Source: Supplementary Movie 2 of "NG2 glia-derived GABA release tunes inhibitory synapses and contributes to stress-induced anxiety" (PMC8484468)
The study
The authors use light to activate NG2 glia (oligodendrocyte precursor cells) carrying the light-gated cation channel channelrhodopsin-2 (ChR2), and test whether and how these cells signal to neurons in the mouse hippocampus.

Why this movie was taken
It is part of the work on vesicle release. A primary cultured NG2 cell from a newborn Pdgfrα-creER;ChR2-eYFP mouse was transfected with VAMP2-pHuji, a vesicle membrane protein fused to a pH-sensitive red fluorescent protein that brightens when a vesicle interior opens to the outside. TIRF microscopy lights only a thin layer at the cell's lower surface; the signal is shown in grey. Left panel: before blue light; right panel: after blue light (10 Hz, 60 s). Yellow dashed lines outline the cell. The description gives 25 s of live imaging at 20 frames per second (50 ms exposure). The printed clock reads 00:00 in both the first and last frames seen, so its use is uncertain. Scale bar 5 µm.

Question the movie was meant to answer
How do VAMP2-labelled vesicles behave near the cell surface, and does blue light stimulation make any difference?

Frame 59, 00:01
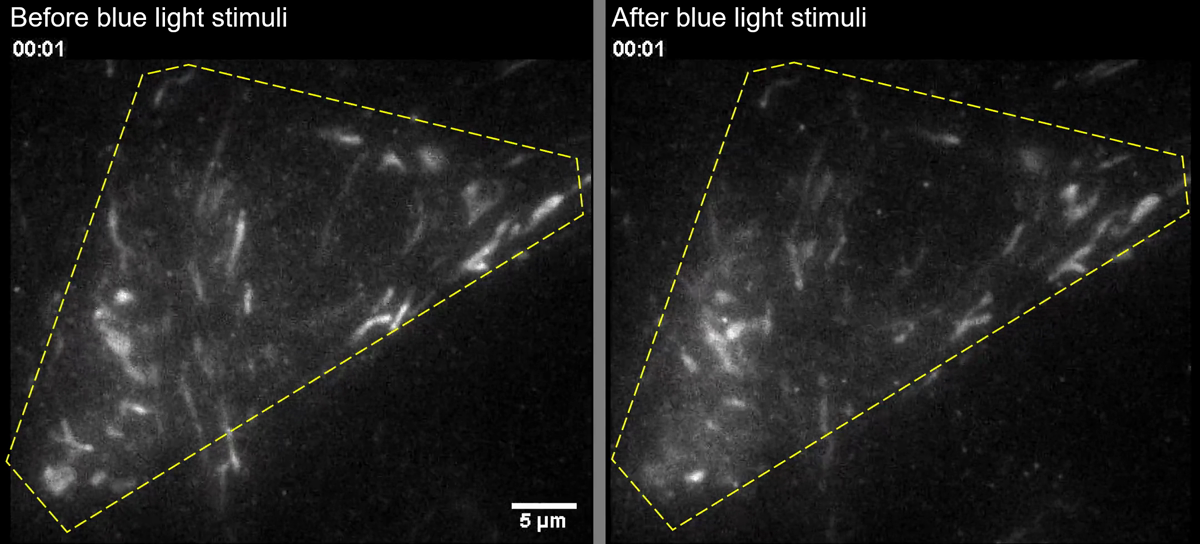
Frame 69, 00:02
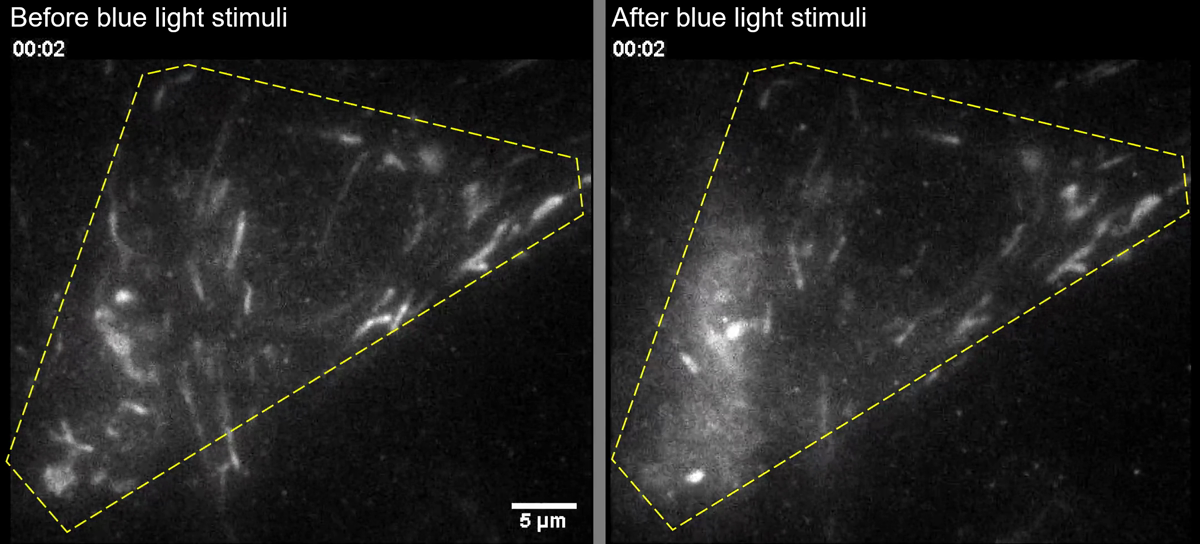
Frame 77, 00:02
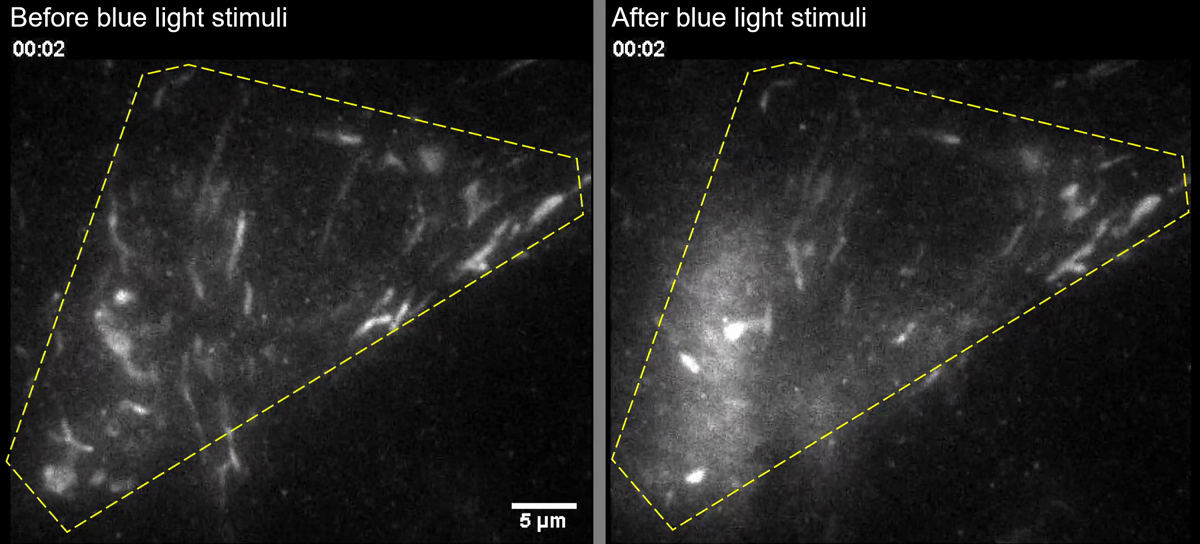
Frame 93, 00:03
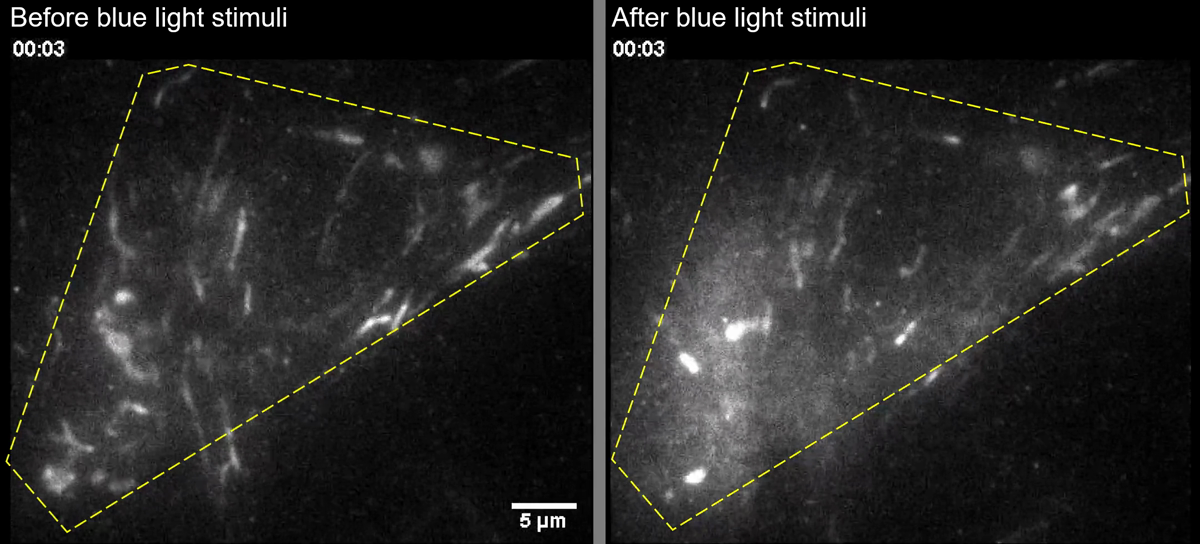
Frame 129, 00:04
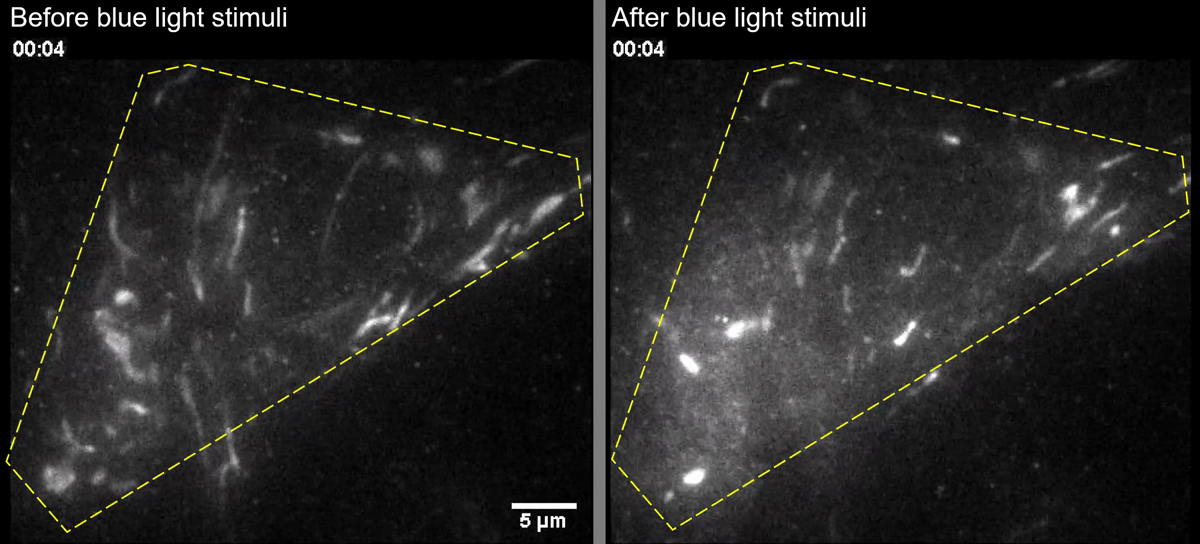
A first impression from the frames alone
A fast front crosses the underside twice, starting at the flank both times. Diffuse VAMP2 signal rises first on the flank just after 00:02 and reaches the far-tip region in a little over half a second. It then thins, and rises again at the flank from about 00:07. The distance and time in the notes (nearly 30 µm in just over 0.5 s) imply roughly 50 µm/s, far too fast for a membrane protein to diffuse and fast for many glial calcium waves. The repeated origin suggests a fixed trigger zone in the flank. A regenerative calcium or voltage-linked signal could drive fusion in turn, or a contractile or hydraulic pulse could press the underside to the glass. No comparable front appears before light. The cause is inference.

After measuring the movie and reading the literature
One side leads two cell-wide signal rises
In one cultured NG2 glial cell filmed after blue light, vesicle-protein signal brightened twice across the underside; one flank led both times (2 of 2), but only the first rise moved onward towards the far end, and whether light caused either is untested.

The tests that would settle the cause could not be run: calcium, a surface dye, chelation, TeTX on this event, ChR2-negative cells and other cells. Everything below concerns one cell and two events.

VAMP2-pHuji is dim in acidic compartments and brightens when they open outwards. In the recording after light, diffuse signal under the cell rises twice, near 2 s and 7 s. The same cell's pre-light recording shows neither. That does not prove light is the cause. In the paper's own Fig. 5l, a pre-light control crop goes from dark to hazy between 0 and 2.5 s (by eye), so starting the recording may itself trigger a rise.

The first reader saw a front cross twice from the flank. The common start holds: in 2 of 2 events, all 11 non-flank patches follow all 3 flank patches at 10, 25 and 50% of the rise. The crossing holds in 1 of 2. Event 1 arrives later with distance, equivalent to roughly 50-75 µm/s, though much of the delay falls near the flank edge. Event 2 has no gradient beyond the flank (p=0.76), while a synthetic 50 µm/s front was recovered by the same method. Its flank step could be a separate local event.

Is protein delivered, or is the membrane pressed to the glass? Pressing that doubled the signal would give a structure gain of 1.65-1.95; added haze alone gives 0.97. In event 1, haze doubles and structure gain falls to about 0.4-0.6 in flank and right zones. Structure loss jumps from 2.4% to 19.3% in equal intervals; the left panel never exceeds 3.1%. This favours fusion. Diffusion from the flank is far too slow (inference).

Several results go against that reading. Flank tubules fade about half a second after the haze rises, one tubule box barely changes, and puncta do not peak with either event. Structure gain was already falling in two zones before event 1; one flank strip brightens; in event 2 some structures brighten with the haze. Membrane movement may therefore contribute, and surface pH change is open.

Calcium is plausible because the paper shows light-evoked calcium rises blocked by KB-R7943, but none was recorded here.

The paper reports more fusion spots after light; I found no account of cell-wide rises or their order. The nearest paper opened links VAMP2-mediated endosome exocytosis to a calcium wave in wounded endothelium. What remains new is a twice-repeated flank lead in one NG2 cell: a new case of a known kind, cause unproven.

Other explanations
(a) Underside pressed towards the glass: about 15%. For: haze is reversible; the flank edge is present from the first frame; event 2 structures in mid-cell and tip brighten (1.39-1.44, 1.17-1.23) with haze 1.69-1.72 and 1.53-1.57, and a flank strip brightens in event 1. Against: in the main event 1 zones structure gain falls, whereas pure approach would read 1.65-1.95. No surface dye, so a part is not excluded, above all in event 2.
(b) Effect of starting the recording (laser exposure), not of blue light: about 35% as trigger, compatible with fusion as source. For: event 1 comes about 2 s in; Fig. 5l pre-light crop also gains haze by 2.5 s. Against: this cell's own pre-light recording shows nothing.
(c) Surface alkalinisation brightening surface pHuji: about 10%. For: fast, reversible; calcium extrusion alkalinises the neuromuscular cleft. Against: does not explain lasting tubule loss or point bursts.
(d) Membrane damage or phototoxicity with repair exocytosis: about 10%; resembles wounded endothelium; no wound visible, no ChR2-negative control.
(e) Event 2's flank step is a separate local event that merely precedes the cell-wide rise: not excluded with n=2.
(f) Lateral diffusion from the flank: too slow by more than tenfold (inference).
(g) Lamp or display artefact: under 5%.
Trigger (b) and source rivals overlap, so the figures do not sum to 100%.

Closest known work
Nearest: PMC10161044 (opened). In wounded endothelial cells early-endosome disappearance follows the injury-evoked calcium wave, and VAMP2 mediates the exocytosis. Same: VAMP2, endosome loss in step with a spreading signal. Differs: wound, different cell, local to the wound; histamine did not evoke it. Left as new: two successive cell-wide rises in an NG2 glial cell with the same flank leading, in 1 cell.
PMC10667805 (opened): injury- or ionomycin-triggered early-endosome fusion with spread into the membrane under TIRF; no repeated cell-wide timing in the passages read.
PMC9508103 (opened): VAMP2/3-pHluorin full fusion in the oligodendrocyte lineage; isolated events in the passages read.
PMC9946447 (opened): VAMP2/3 puncta in cultured OPCs; no wave in the passages read.
PMC10423045 (opened): basis for rival (c).
PMC3914554 (abstract only): evoked astrocyte exocytosis by TIRF.

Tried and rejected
Broad event-2 half-rise window hid the flank lead because it included the 9.3 s burst; narrower windows and equal absolute thresholds replaced it, and the flank lead held in all 3 windows tried. Constant-speed front: rejected for event 2, approximate for event 1. Puncta count: rises from 226-300 to about 430 per s by 2-3 s and stays 326-435 until the last bin, no peaks; left panel falls instead. Tubules as sole source: rejected for the first flank haze, since loss lags. Earlier unmatched loss baseline replaced by equal intervals. 'Only after light' narrowed after Fig. 5l's 0 s frames. First script ran out of memory after saving data. Only every second file frame was decoded, so steps are about 0.066 s.

